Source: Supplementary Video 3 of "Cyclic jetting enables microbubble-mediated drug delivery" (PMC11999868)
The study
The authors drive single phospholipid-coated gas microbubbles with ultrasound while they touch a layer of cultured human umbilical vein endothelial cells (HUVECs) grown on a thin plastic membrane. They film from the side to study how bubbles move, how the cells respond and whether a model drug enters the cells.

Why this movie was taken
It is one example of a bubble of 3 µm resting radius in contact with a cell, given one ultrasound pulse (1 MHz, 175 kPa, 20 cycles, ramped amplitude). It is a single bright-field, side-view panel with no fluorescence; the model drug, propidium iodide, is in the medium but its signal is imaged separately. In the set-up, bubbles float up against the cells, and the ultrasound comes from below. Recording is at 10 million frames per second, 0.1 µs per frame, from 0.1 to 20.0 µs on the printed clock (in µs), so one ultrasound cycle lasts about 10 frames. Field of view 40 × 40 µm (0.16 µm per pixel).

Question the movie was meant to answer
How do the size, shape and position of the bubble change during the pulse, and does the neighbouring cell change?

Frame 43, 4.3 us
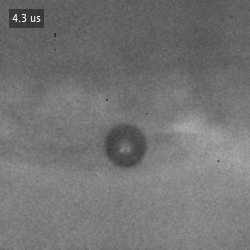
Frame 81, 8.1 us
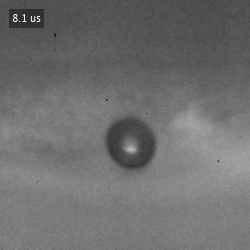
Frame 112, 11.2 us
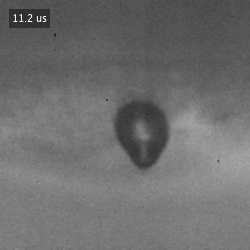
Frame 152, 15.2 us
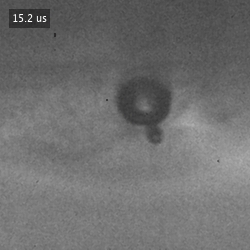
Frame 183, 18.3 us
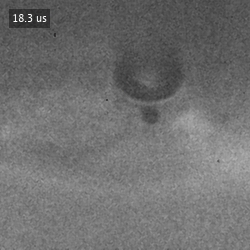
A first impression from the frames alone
A far-side lobe folds back into the bubble and leaves axial traces, suggesting recurrent microjets aimed at the cell at only 175 kPa. Seen: a lobe grows on the side away from the cell (10.0-10.5 µs). The gas then collapses into a narrow axial chain (10.9 µs), and at 11.2 µs a pear-shaped bubble carries a thin pale streak from its tip to its centre. At 13.1 µs the far wall is flat with structure inside the gas, after a forward jump. Known: an infolding lobe or wall can focus liquid into a jet. Inference: jets may arise from shape instability in successive collapses at modest pressure, not from one violent inertial collapse. That would give the cell a repeated, localised puncturing load. No jet tip is resolved, and a curved gas surface can refract light into a similar streak.

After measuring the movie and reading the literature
Pulsing bubble repeatedly lunges toward a cell
In this one movie a gas bubble shaken by ultrasound jumped strongly toward a cell at 3 of 13 collapses, which fits the cyclic jets its authors report, while the lobe and pale streak noted by the first reader are not evidence of a jet toward the cell and may point the other way.

Ultrasound-driven bubbles can open a nearby cell for drugs. The first reader proposed that this bubble grows a lobe on the side away from the cell, that the lobe folds in, and that repeated jets strike the cell at modest pressure.

Limits first. No liquid thread is resolved, drug entry is not in this movie, and my ray trace failed its control on a round bubble. The mechanism is therefore inferred.

The shapes are real. The bubble is smooth at frame 98, has a lobe at the collapse of frame 99, is a narrow chain at 109 and a pear with a pale axial line at 112; the line is clear in one frame. The far wall is flat at frames 130-131. But the lobe comes out at a collapse, and across the next one the far end moves 8-11 pixels away from the cell at three of four thresholds. There is no visible infolding before the streak. In the authors' own inertial jet, the pear's pointed tip lies where the jet is heading. By that likeness, the frame-112 pear would record a jet away from the cell, as expected of a mode whose jets alternate in direction. This is a lead, not a result.

Better evidence for cell-directed motion is the far wall, which moves 2.7, 4.0 and 5.3 um toward the cell at 3 of 13 collapses. The weaker-driven Video 1 shows no such jump at five collapses, Video 2 shows shifts at four of four, and Video 15 alternates large and small. Jets and acoustic translation probably both contribute.

'Modest' needs care: the bubble grows to 2.1-2.3 times its resting radius (areas), at or above the line the paper uses for inertial cavitation. A share for a pressure-gradient jet near the stiff plastic cannot be dismissed in this bubble; the case for shape instability rests on the paper's soft-gel experiments.

The central claim is already in print. The abstract says cyclic jets come from shape instabilities, and Extended Data Fig. 2 marks jets at 13.0 and 14.0 us in this movie, with dye uptake. Repeated jets, jumps and reverse jets were known at 200 kHz and higher pressure (PMC6863384).

What is left is small: the unshown shapes at 10.0-11.2 us, and a possible four-cycle spacing of the large jumps. The latter rests on three events, gives permutation p values of 0.04-0.11 with the period chosen afterwards, and is not seen in Videos 2 or 15. The finding is ordinary for this paper and scores low.

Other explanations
1. Streak is refraction: a jet-free pear of the frame-112 outline lights the tip axis (assumed NA 0.7: axis 0.43-0.65 against 0.00 at 12 px off axis in the last 12 px). Against: the model fails its control, making the round bubble's bright centre (frame 86) much too wide, and predicts 13-20 px where 5-8 px is seen. Inconclusive; about 50% that refraction alone suffices.
2. Pinched gas or daughter bubble rather than a shape lobe: a separate bubble is clear from frame 149 and in Extended Data Fig. 2 at 15.0 us; the first lobe, however, is re-absorbed. About 35%, compatible with either jet direction.
3. Pressure-gradient (inertial) jet helped by the stiff plastic: for, expansion at or above twice rest radius, growing substrate impulse in the paper, largest jumps later and nearer the substrate; against, the bubble survives and repeats, and the paper's soft-substrate bubbles jet without a stiff plate. About 20% as main cause.
4. Translation without any jet: about 15%. Cannot be excluded from the movie alone.
5. Display or splice artefact: under 2%.

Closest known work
PMC11999868 (source, opened): same movie and same claim; leaves only the unshown 10-11.2 us shapes. PMC6863384 (opened at passages): repeated microbubble jetting with sudden intermittent translation, and rebound jets back through the bubble, at 200 kHz and 0.7-1.5 MPa; same kind of behaviour, including reverse jets, but gradient-driven, no cells. PMC13028647 (not opened; abstract): surface modes and cleavage of 25-82.5 um bubbles at 16.6 kHz. PMC10834669 (not opened; abstract): X-ray holography of jetting bubble interiors.

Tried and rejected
First ray trace gave no output; the second failed its round-bubble control, so it is only a caution. Automatic neck detection missed the plainly visible lobe and was discarded. First tracking of Videos 1 and 2 was corrupted by background; repeated at higher thresholds, usable for Video 2 to about frame 109 and Video 1 to about frame 110, not for Video 16. Two- and four-cycle permutation tests did not give firm support. A keyword search for 'subharmonic' and similar also missed 'alternat', which is in the text, so it is not used as evidence of absence. Jet speed was not estimated.

